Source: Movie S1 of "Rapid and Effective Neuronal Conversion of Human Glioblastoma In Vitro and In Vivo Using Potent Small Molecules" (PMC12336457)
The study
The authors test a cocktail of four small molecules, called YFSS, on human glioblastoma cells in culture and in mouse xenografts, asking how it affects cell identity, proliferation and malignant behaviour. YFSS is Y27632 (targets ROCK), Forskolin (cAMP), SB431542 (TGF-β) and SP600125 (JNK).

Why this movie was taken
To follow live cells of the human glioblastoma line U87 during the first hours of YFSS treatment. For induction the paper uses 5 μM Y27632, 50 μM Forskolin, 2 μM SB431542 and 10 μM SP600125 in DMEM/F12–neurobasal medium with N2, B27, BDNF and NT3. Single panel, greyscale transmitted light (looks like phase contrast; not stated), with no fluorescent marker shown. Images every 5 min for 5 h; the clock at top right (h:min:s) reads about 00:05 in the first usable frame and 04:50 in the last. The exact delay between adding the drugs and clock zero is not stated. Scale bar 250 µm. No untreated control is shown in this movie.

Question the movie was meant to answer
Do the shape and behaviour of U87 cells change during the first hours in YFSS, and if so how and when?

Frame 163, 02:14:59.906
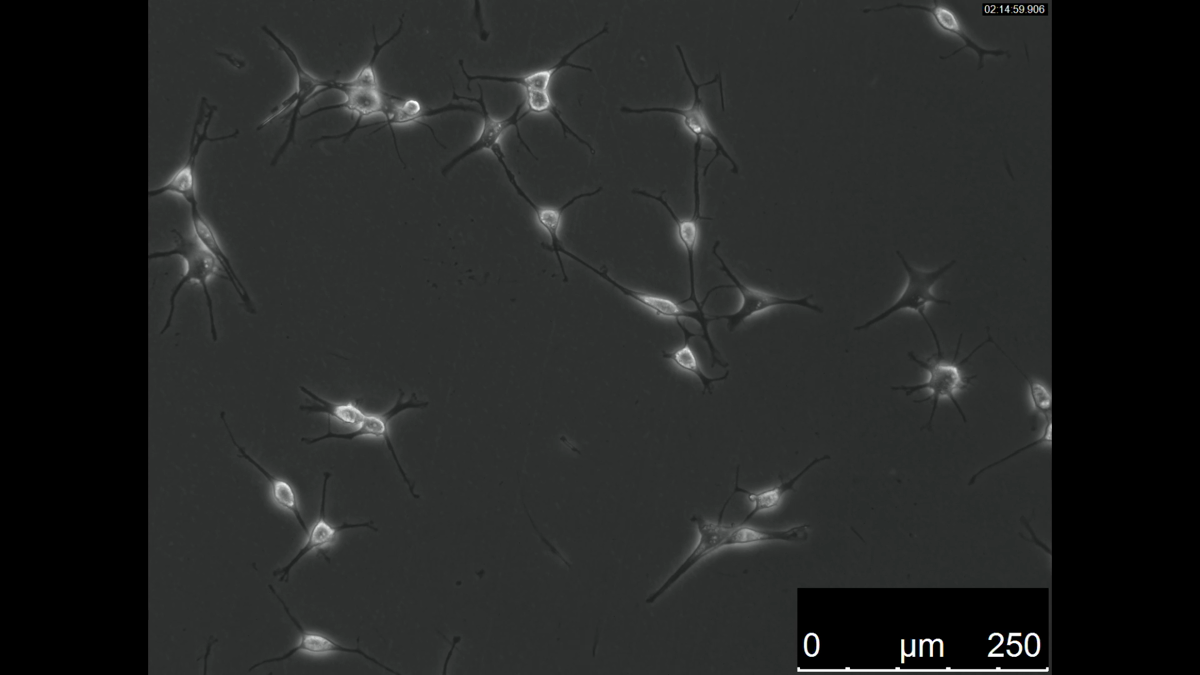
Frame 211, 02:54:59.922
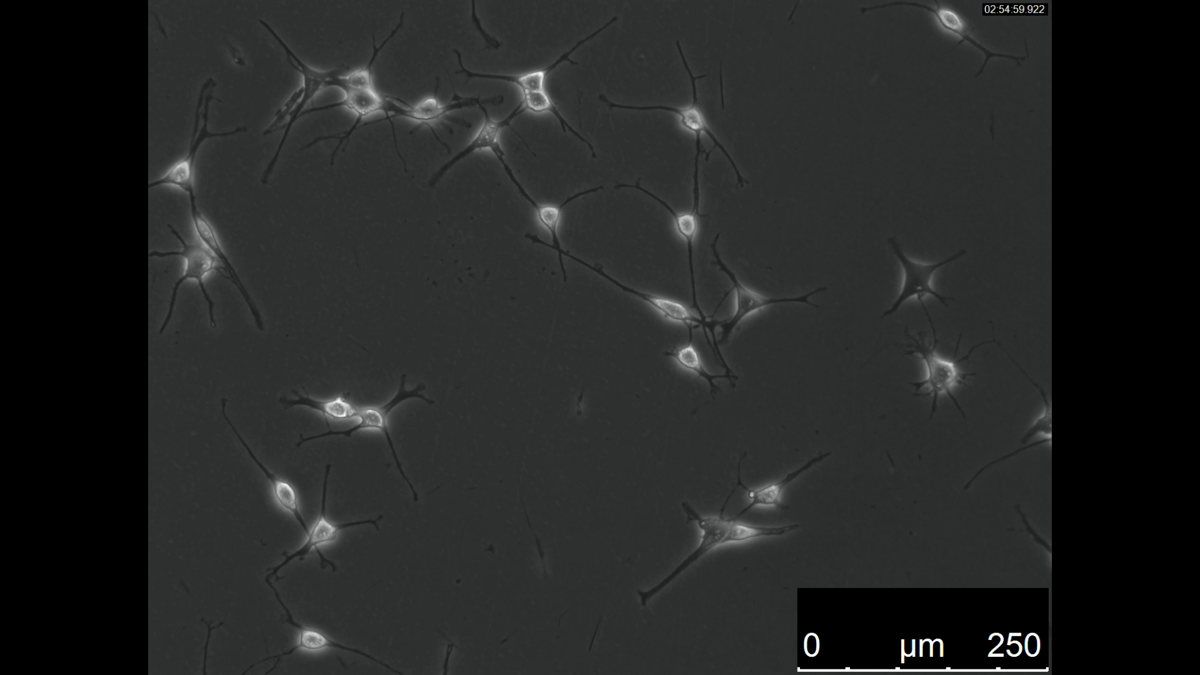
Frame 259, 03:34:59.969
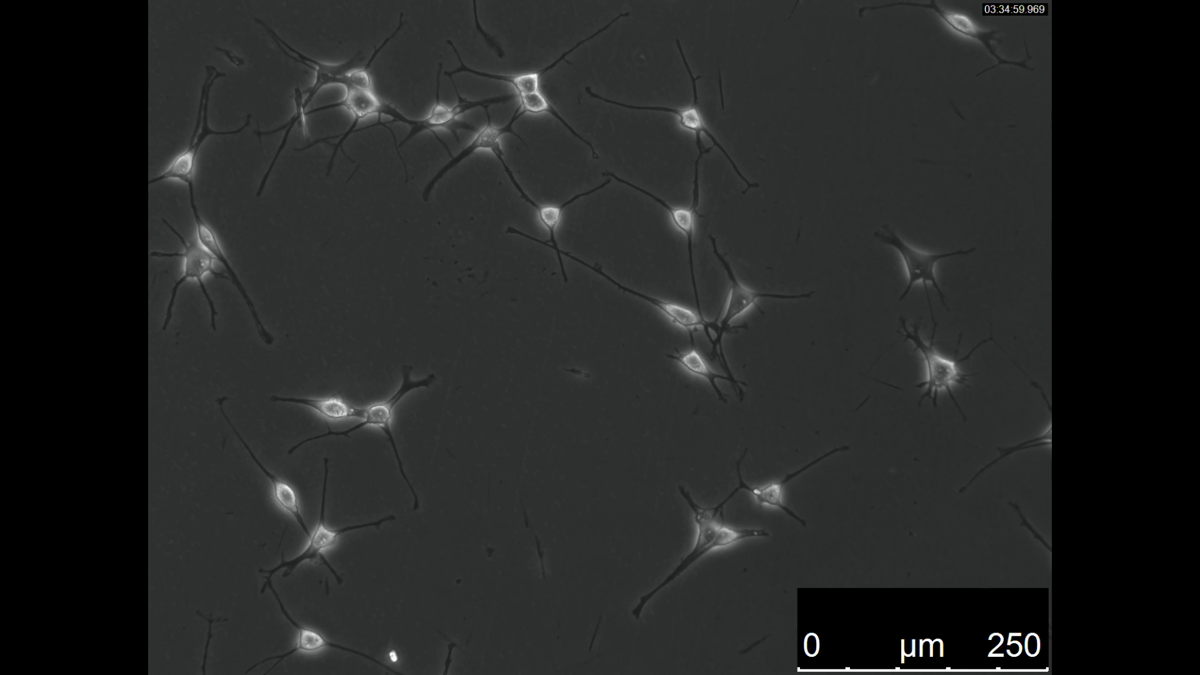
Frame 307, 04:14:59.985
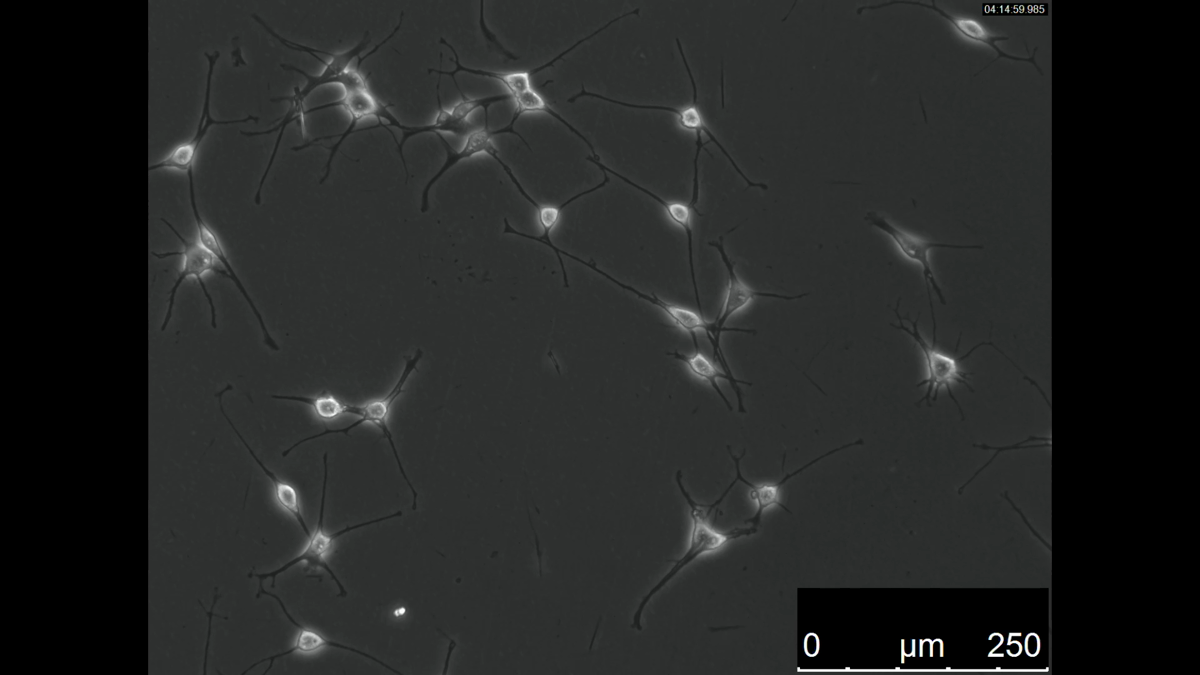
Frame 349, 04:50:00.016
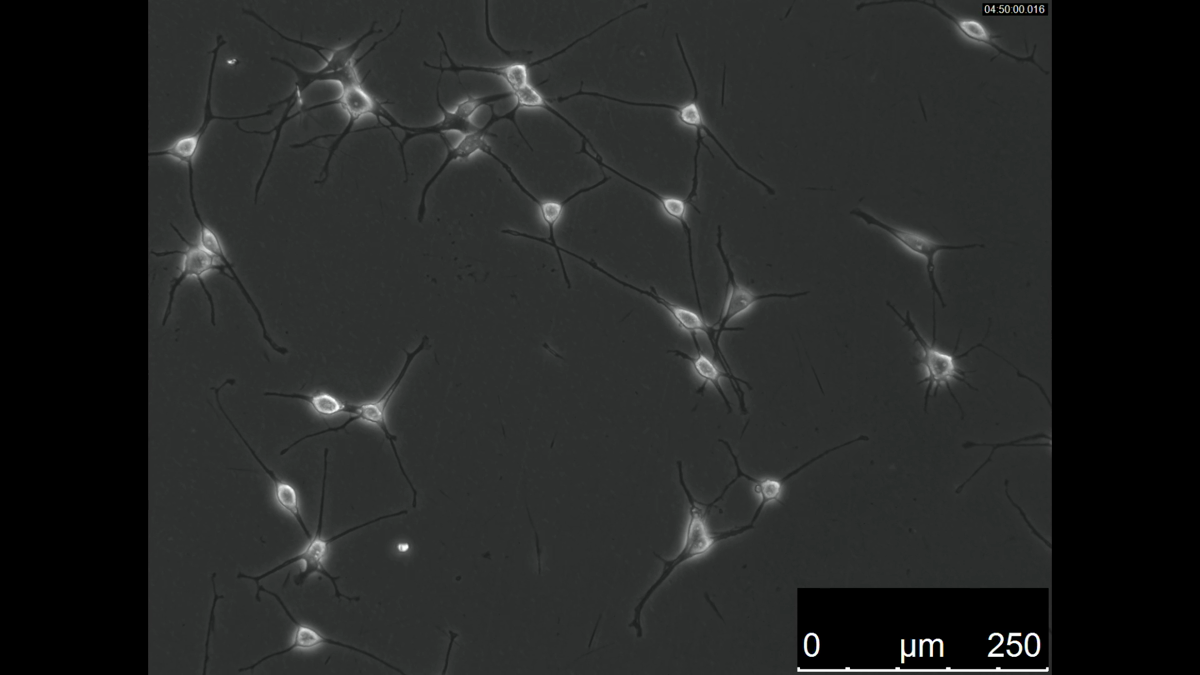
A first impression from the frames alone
Arms from three separate cells converge on one small spot and stay there. The arms of two cells face each other across a shrinking gap and meet by about 3:25. By about 4:15 a long arm of the upper-middle pair has reached the same spot, so three arms share one node that lasts to the end. The notes treat these as two separate contacts. Three tips ending together in a mostly empty field is worth testing as guidance, contact capture or an adhesive substrate patch; chance also remains possible, since only one such node is clear. If real, it would mean the cocktail produces target-directed outgrowth as well as loss of contractility.

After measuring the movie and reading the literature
Three glioma arms join one after another
In drug-treated glioblastoma cells one growing arm touched a second cell's arm, then moved on to a third arm whose tip had sat nearby for about three hours, leaving all three linked; a test across this one field found no clear tendency of arms to steer towards each other, though a weak one is not excluded.

No untreated control, membrane label or second field exists here, so whether YFSS causes this behaviour, or whether the cells truly join, cannot be tested. What can be checked is the sequence and whether arms aim at each other.

The first reader saw three arms converge on one spot. The meeting is real (one event), but its description changes. Call the arms A (cell below the upper-middle group), B (vertical pair's lower cell) and C (upper-middle pair). From about 1 h B grows towards A, whose tip stalls for about 65 min. They touch at about 3:25-3:30. C did not then arrive: its tip had stayed within about 11 px for 2 h 50 min (35 images). B moved past A, met C at about 4:00-4:10 and slid along it. A's tip bent with B, then dropped back 10-14 µm, leaving a thin thread. The thread beats empty-field and near-shaft controls in 12 of 12 images, although its middle is almost lost at f337, and a cruder contrast test missed it in the last three images. So the 'node' is a B-C overlap of 25-30 µm plus a loosely tethered third arm. Drift is 3 px or less from f199 on.

Do tips aim? Across the field they turned towards the nearest foreign arm in 43 of 77 steps (null 50% ± 6%, p=0.20). Close encounters numbered 5 of 34 tracks, as in mirrored tracks. Moderate steering (gain 0.2) would have been found 92% of the time, weak steering (0.1) only 40%. So target-directed outgrowth is not supported, but weak attraction remains open. Individual cases point both ways: a lower-middle pair stalls about 12 µm apart, while in the upper left, after two tips pass without contact, one curls towards the other's shaft.

All three contacts examined, A-B, B-C and a lower-left pair, stayed linked to the end. Adhesion is inferred from bending and persistence. A sticky substrate patch is unlikely, because the tips stopped in different places and B passed through.

The paper uses the movie for shape change by 2 h; the text passages, Figures 1 and 4, graphical abstract and supplement captions opened do not address encounters. Figure S1C pictures could not be displayed. The other two movies are day-7 calcium recordings. Axon zippering after contact is established, and ROCK inhibition is known to lengthen glioblastoma arms. What remains new is one timed sequence, of modest interest. Two-colour membranes, untreated cells and many fields would be the test.

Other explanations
1. Directed attraction by a short-range cue or tip sensing. For: A and B face each other, A's late advance, the upper-left tip that curls towards a neighbour, a small non-significant excess (43 of 77). Against: no significant turning, no excess encounters, one facing pair stalls, and one pair passes before any turn. About 18%.
2. Adhesive patch in the substrate. For: C's tip parked there, A's stalled nearby. Against: A stopped about 35-40 px from C's tip, B moved through, A was pulled off its stall point, and no mark is visible there. About 5%.
3. Overlap in different planes without contact. For: transmitted light cannot prove a junction; thread very faint at f337. Against: A bends as B moves, B turns along C. About 7%.
4. Drift or repeated frames: excluded.

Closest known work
PMC5478281 (opened), nearest in behaviour: mouse olfactory axons zipper by shaft adhesion against tension, and protrusions that extend and touch another shaft occasionally mediate interactions at a distance. Same: arms touch, then run together. Differs: real axons, older network, measured forces.
PMC9103681 (opened), nearest in cell type: Y-27632 lengthens tumour microtubes in patient-derived glioblastoma spheres while cell bodies stay static. Differs: 3D, 96 h, no single-tip encounters in the passages read. It cites da Silva et al. 2019 (J Cell Sci, chemically induced neurite-like outgrowth and a multicellular network in patient-derived glioblastoma cells), possibly closer; three searches did not return it, so unread.
PMC10879881 (not opened): forskolin makes human somatic cells neuron-like in 24-36 h.
PMC13237313 (not opened): review of nanotubes, including formation when cells separate; resembles A's thread only in outline.
Left as new: only this timed sequence in U87 cells under YFSS, one event.

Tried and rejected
Phase correlation for drift failed on near-empty windows; replaced by template matching on fixed debris. Fixed-window thread contrast was spoiled by halo; replaced by a ridge-path score with empty-field and near-shaft controls. Turning test at five settings: none significant. Mirrored-track encounters: no excess. Two analysis calls returned nothing and were rerun in lighter form. A further arm, of the vertical pair's upper cell, nears the upper-middle pair but shows no clear contact by f349, so it was not counted.

